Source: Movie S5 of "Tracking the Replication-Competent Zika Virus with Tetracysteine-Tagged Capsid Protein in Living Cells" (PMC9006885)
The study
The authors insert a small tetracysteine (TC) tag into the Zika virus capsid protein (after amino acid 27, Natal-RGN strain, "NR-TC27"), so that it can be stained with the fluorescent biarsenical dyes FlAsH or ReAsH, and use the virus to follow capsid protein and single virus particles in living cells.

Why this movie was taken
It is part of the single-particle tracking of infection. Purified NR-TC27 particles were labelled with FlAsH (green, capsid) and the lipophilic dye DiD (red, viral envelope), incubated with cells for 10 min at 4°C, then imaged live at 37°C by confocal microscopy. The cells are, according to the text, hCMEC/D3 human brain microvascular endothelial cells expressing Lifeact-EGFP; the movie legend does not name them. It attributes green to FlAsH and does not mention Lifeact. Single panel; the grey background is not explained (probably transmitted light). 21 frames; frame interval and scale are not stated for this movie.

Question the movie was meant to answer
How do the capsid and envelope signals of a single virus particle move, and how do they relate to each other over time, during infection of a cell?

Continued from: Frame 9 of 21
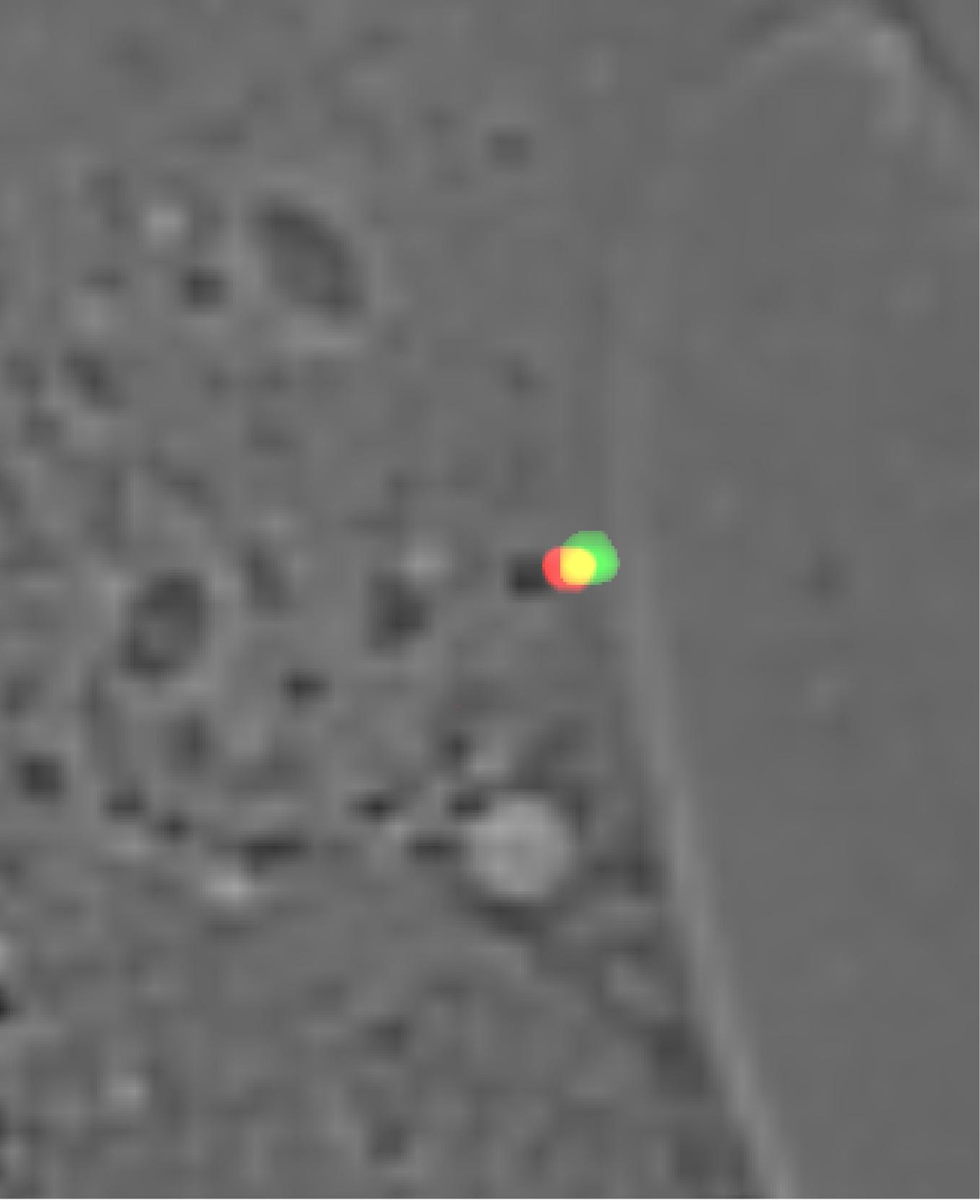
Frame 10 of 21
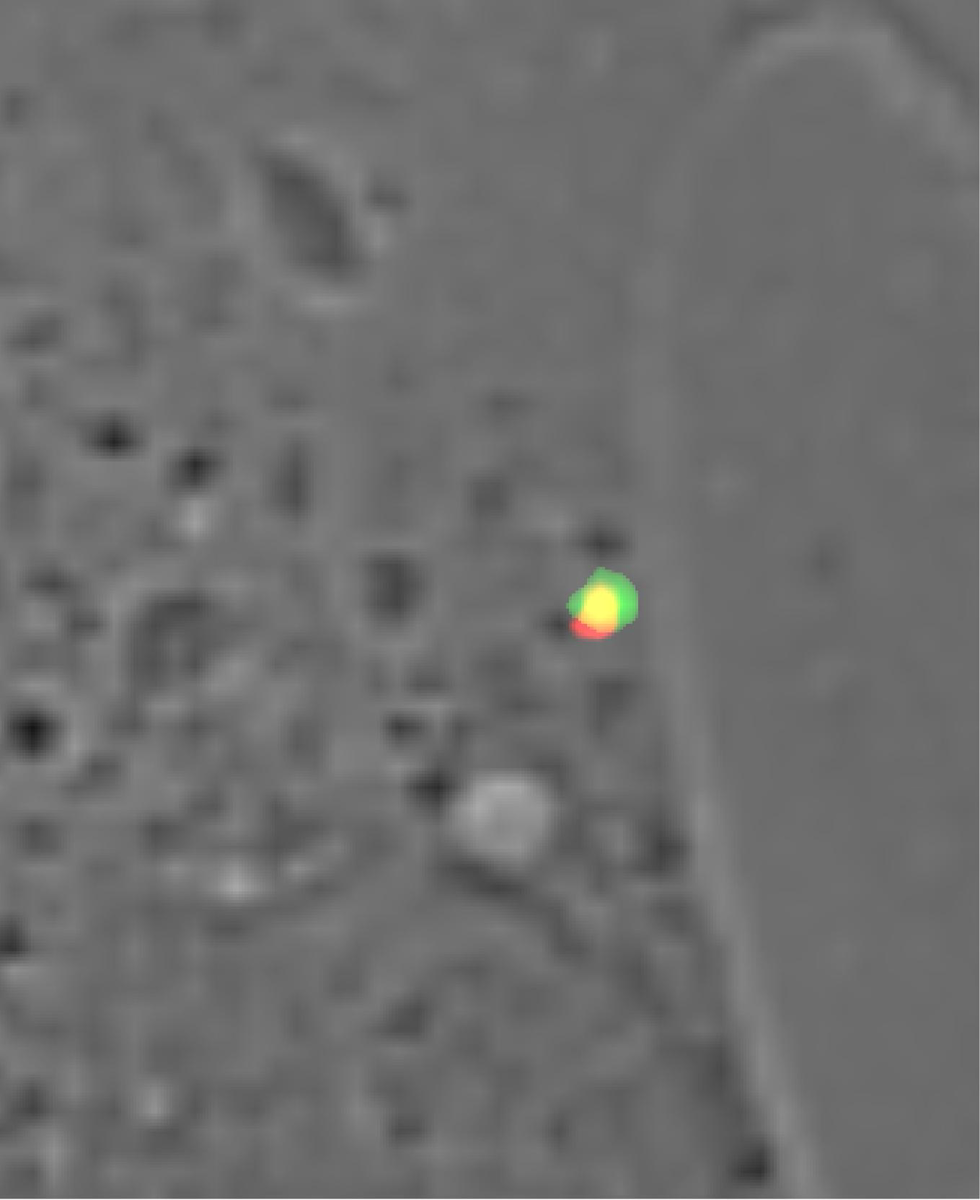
The virion has reversed again, moving back along the cell edge toward the vacuole-like body. It closes the gap by roughly two-thirds of that body's width, partly because the body shifts toward it. This short back-step breaks the run of frames 8 and 9. It would fit an endosome with opposing motors in alternating control, but also confined diffusion or local cytoplasmic movement.

A dark granule still lies on the particle's cell-inward side and has moved with it by a similar amount. If it is the same body, this makes a chance neighbour less likely and modestly favours a shared carrier, though it now looks smaller or partly hidden.

The cell edge has moved outward relative to the speck beyond it, probably a small protrusion, although refocusing could contribute. The particle keeps a similar distance from this margin, so edge movement may account for its sideways shift.

DiD again lies mostly within the capsid signal, so the wider separation in frame 9 was not the start of uncoating.

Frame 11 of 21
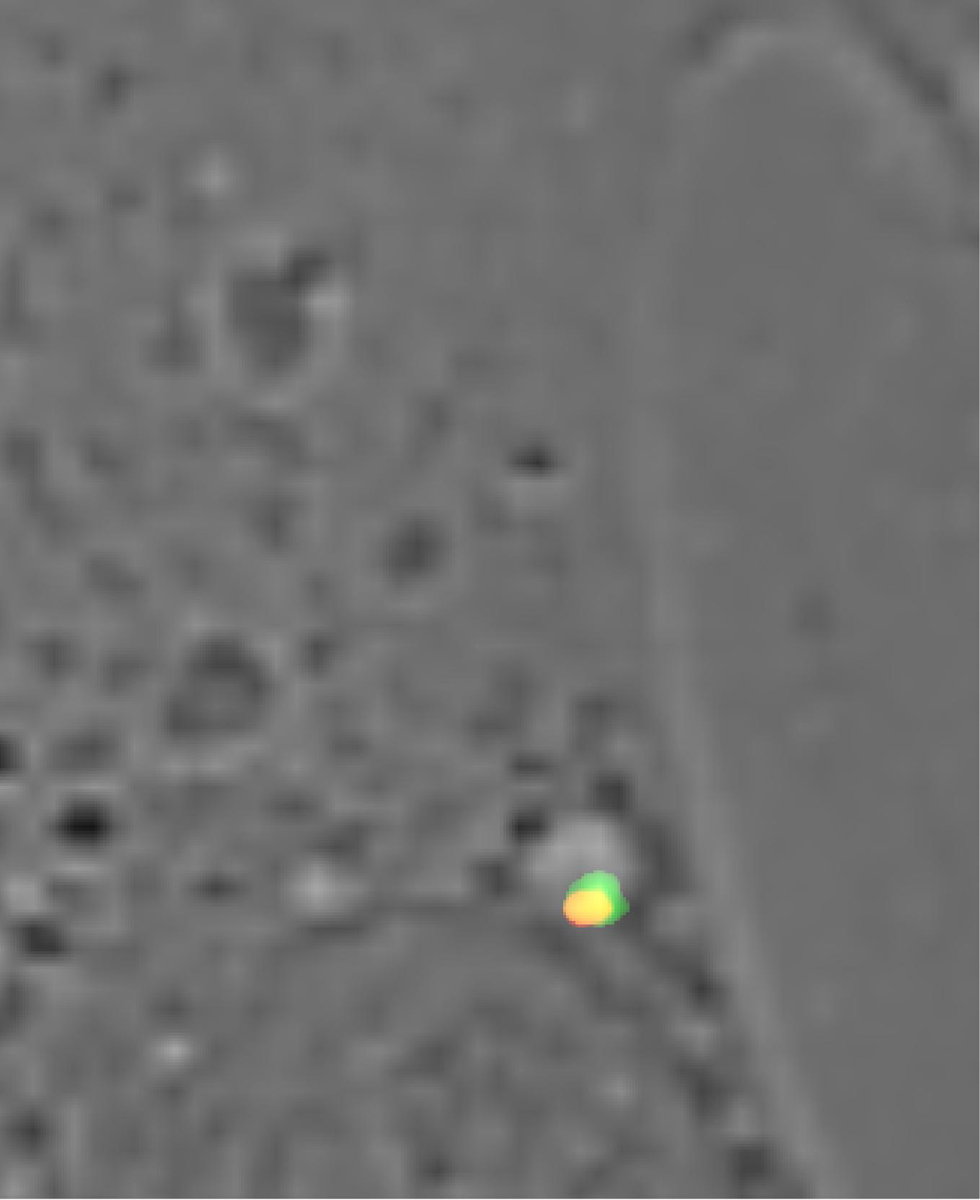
The virion makes a long move back along the cell edge and now overlaps the far rim of the vacuole-like body. Measured against the speck beyond the cell, it covers about 5 µm, more than twice that body's width, while the body itself moves toward the margin with a dark granule still beside it. Frame 10's short back-step was therefore probably the start of another reversal rather than just jitter. Opposing motors on one endosome would explain this, but with about 100 s between frames a diffusing particle confined to the same strip could also turn back. The overlap could mean an endosome docking with a larger endocytic compartment, but passing above or below it would look the same.

The curved boundary beyond the vacuole-like body, bordered by granules, coincides with the near pole of the nucleus in the wider view of this cell. This move was therefore toward the nucleus, as dynein might drive it, although the microtubule organising centre is not visible.

The particle's dark companion is no longer recognisable at its side, which weakens the shared-carrier idea. DiD still lies mostly within the capsid signal, so even this long move has not separated membrane from core.

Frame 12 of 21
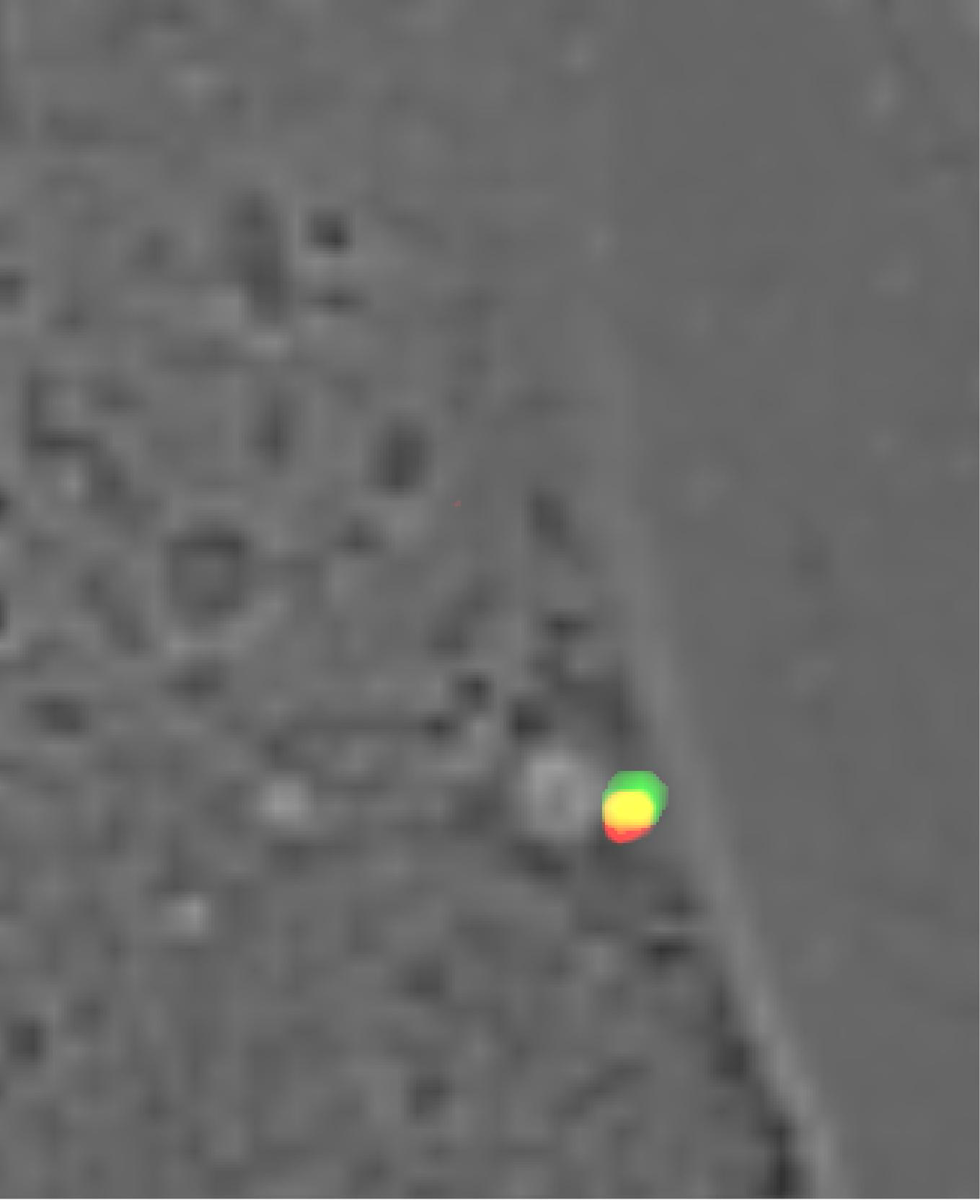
The virion moves off the vacuole-like body and now lies between it and the cell margin. Part of the apparent motion is a shift of the view, since the body and the speck beyond the cell move by almost the same amount along the margin. Measured against the speck, the particle steps back about 1 µm and outward by a similar distance, while the body retreats slightly inward. Their opposite sideways moves weaken stable docking or fusion, though a brief contact remains possible. After the long move toward the nucleus, this would fit a carrier pausing, switching tracks or being jostled.

Granules shift by differing amounts and the cell edge has probably drawn inward, so cytoplasmic and margin movement could contribute. The nuclear boundary is fainter but still lies just beyond the body, so the particle remains at the nuclear shoulder.

DiD now protrudes slightly beyond the capsid signal on the nuclear side, where its offset has lain all along. Their broad overlap still gives no evidence of uncoating.

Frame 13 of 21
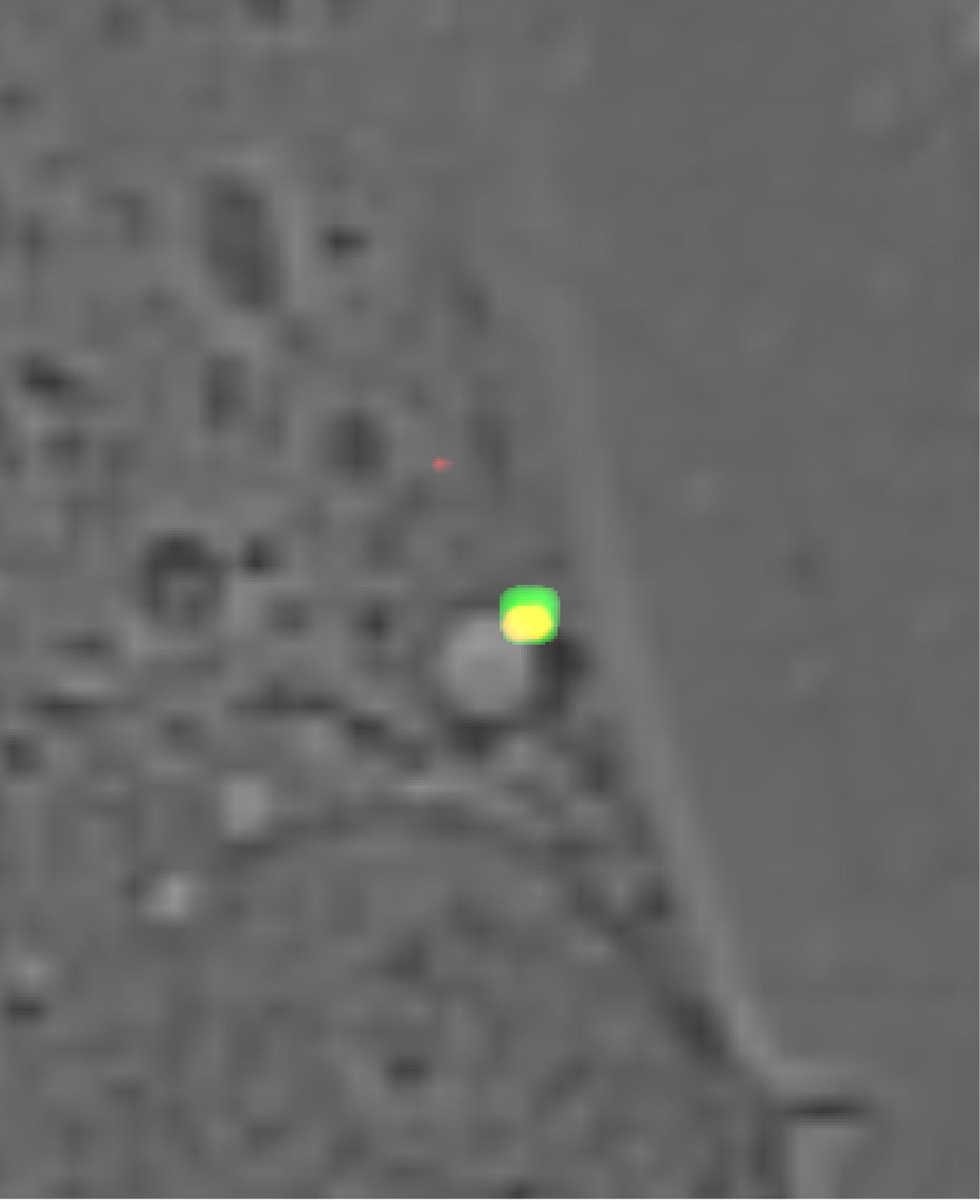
The virion's carrier moves again along the inside of the cell edge, and this time the vacuole-like body goes the same way. The body travels more than its own width and the particle goes farther, ending against its rim. The speck beyond the cell stays put and nearby granules mostly shift inward, so neither reframing nor uniform flow explains this paired move. That revives the brief endosome contact or docking I weakened at frame 12, although local cytoplasmic pushing or chance overlap would look similar.

The curved boundary, bordered by granules, is clear again and probably marks the nuclear edge. The move is away from it, so kinesin could be pulling, though microtubule polarity here is unknown. The cell margin has drawn inward along with many granules, which suggests local retraction; sharper granules suggest refocusing too.

DiD lies wholly within the capsid signal again, toward the trailing side, so membrane and core show no separation.

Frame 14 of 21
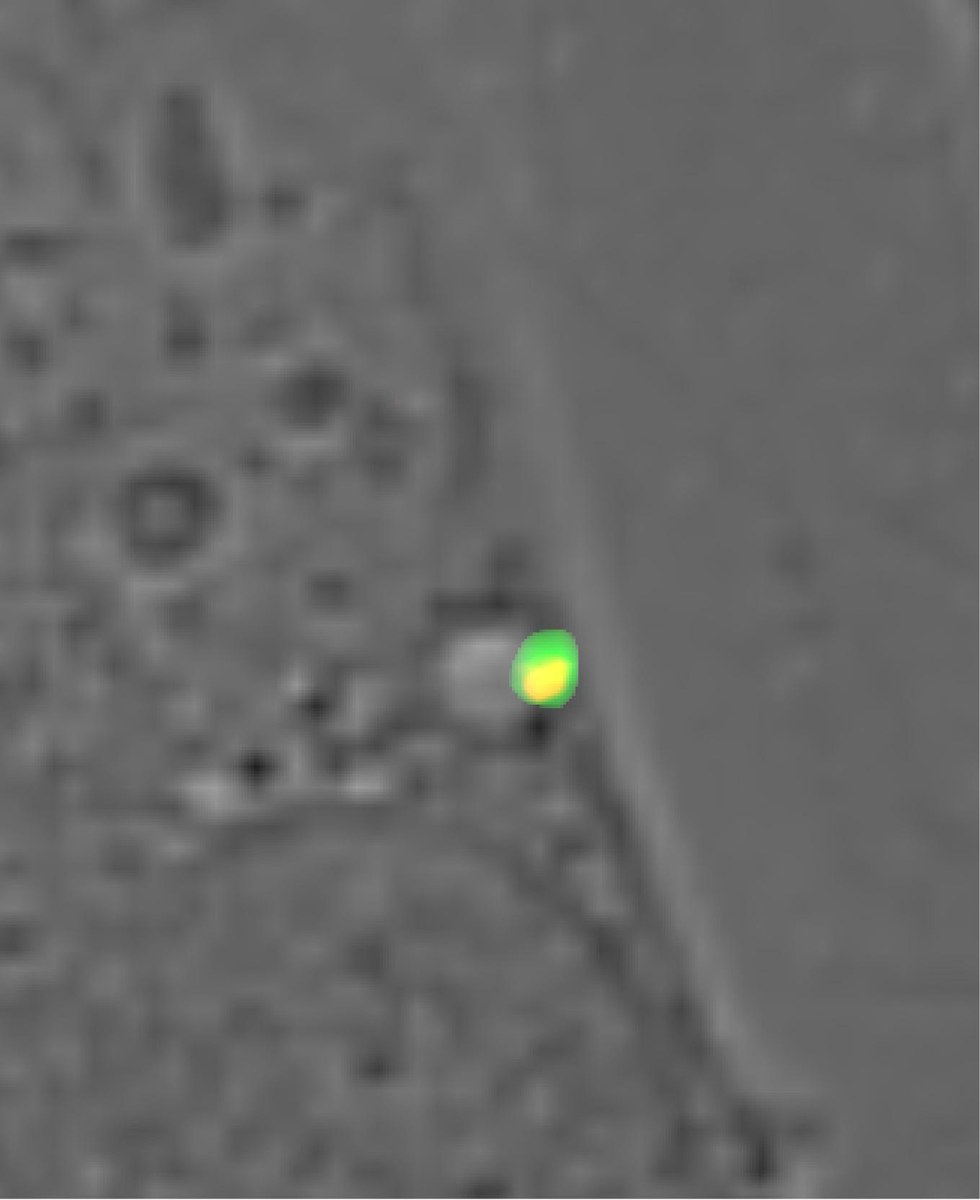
The virion's carrier stays in contact with the vacuole-like body but slides round its rim, from the side away from the presumed nuclear edge to the side facing the cell margin. It travels roughly half the body's width while the body itself barely moves. Two larger vesicle-like structures deeper in the cell shift the opposite way, so uniform flow or reframing cannot explain this. Continued contact modestly strengthens the docking idea from frame 13, perhaps an endosome loosely tethered to a larger compartment. A carrier squeezed between the body and the margin, or passing above or below it, would look similar, and nothing shows fusion.

DiD still lies within the capsid signal, offset toward the nuclear edge as before. Because the particle has reversed, DiD is now on the leading side, which weakens imaging delay as the explanation here; misalignment or several labelled objects fits better. There is no sign of uncoating. The faint DiD-only speck has disappeared, possibly through focus or detection limits.

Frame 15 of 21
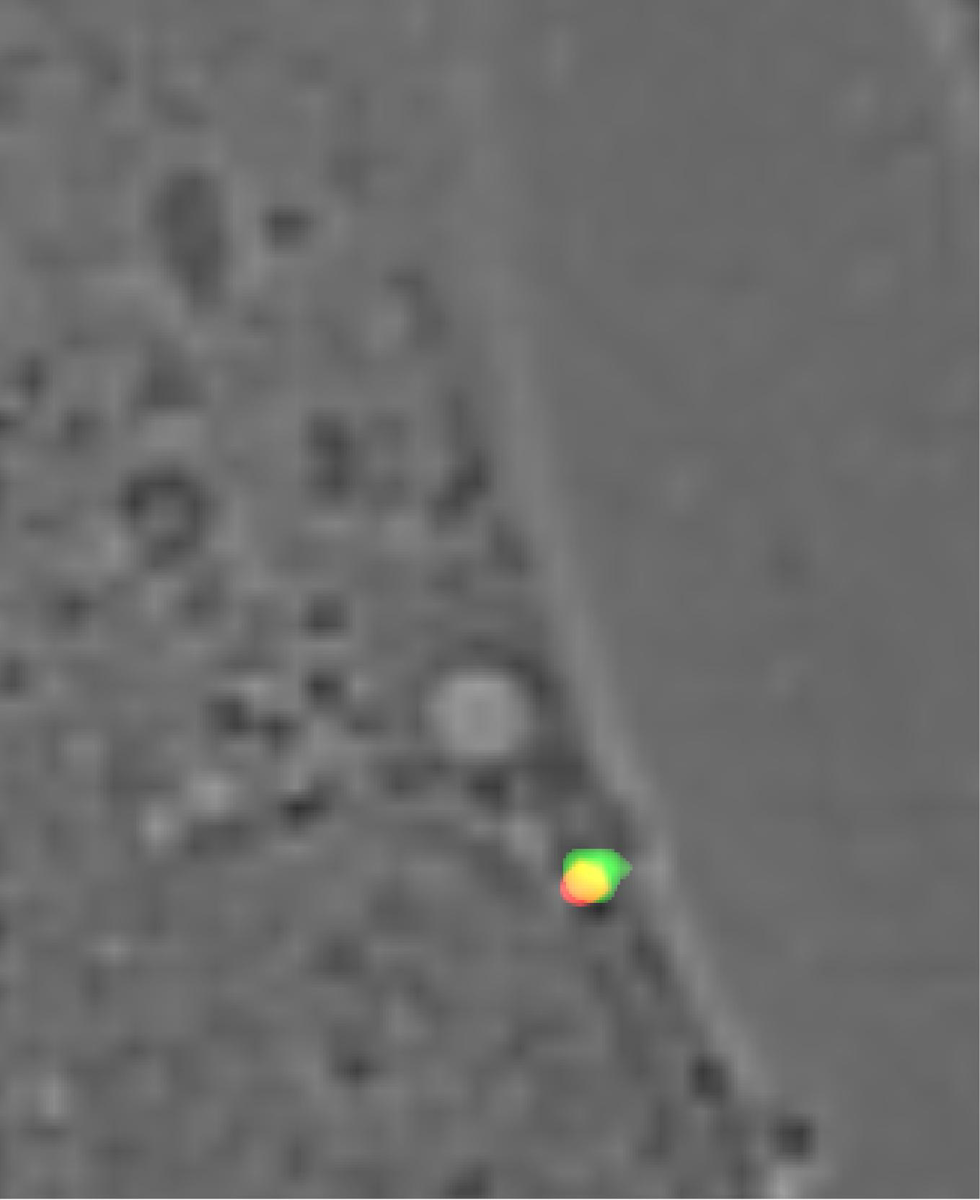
The virion's carrier leaves the vacuole-like body and moves along the inside of the cell edge, into the narrow strip of cytoplasm between the margin and the nuclear flank. It covers about 4.4 µm, roughly twice the body's width, while the body moves only about 1 µm the same way and the ring-shaped vesicle and outside speck barely move. Reframing or uniform flow therefore cannot explain the displacement. The slide round the rim in frame 14 now looks more like the start of this departure than docking, so any contact was brief and the tethering idea is weakened. The particle returns to the strip it occupied in frames 4–7, so it is shuttling over one stretch of the cell edge rather than advancing steadily. Opposing motors could do this, but surface movement remains possible.

A dark granule lies against the particle's leading side, as in frame 14, but another remains beneath the body, so a shared carrier is unproven.

Capsid and DiD complete the move together. DiD protrudes slightly inward and the capsid signal is smaller, which focus could explain, with no clear sign of uncoating.

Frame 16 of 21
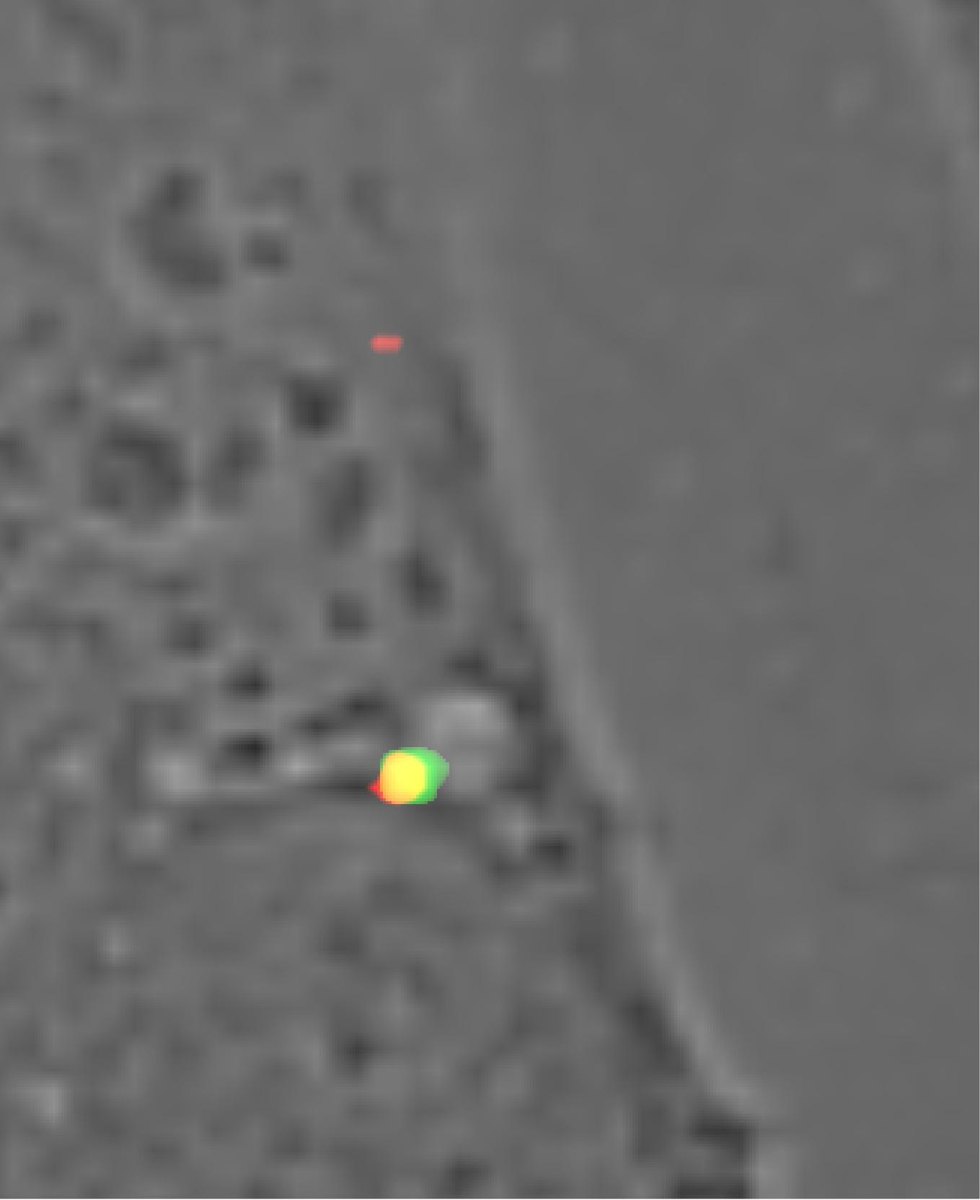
The virion's carrier reverses and, for the first time, moves well inward from the cell margin, coming to lie between the vacuole-like body's inner side and the presumed nuclear edge. It covers roughly twice the body's width, while the body, the outside speck and a small bright spot near the nuclear boundary barely shift, so neither reframing nor uniform flow explains the move. This perinuclear position would fit an endosome switching to another microtubule, and it modestly favours internalisation, although the cell's upper surface would project here too.

The body is now less evenly bright and longer on its nuclear side. Contact could deform it, but many granules also look different, so refocusing or elapsed time is as likely, and fusion is not shown. No dark granule clearly accompanies the particle, which further weakens the shared-carrier idea.

Capsid and DiD overlap strongly, with only a small inward DiD protrusion, so there is no sign of uncoating. A separate DiD-only speck farther up the cell has no visible link to this particle.

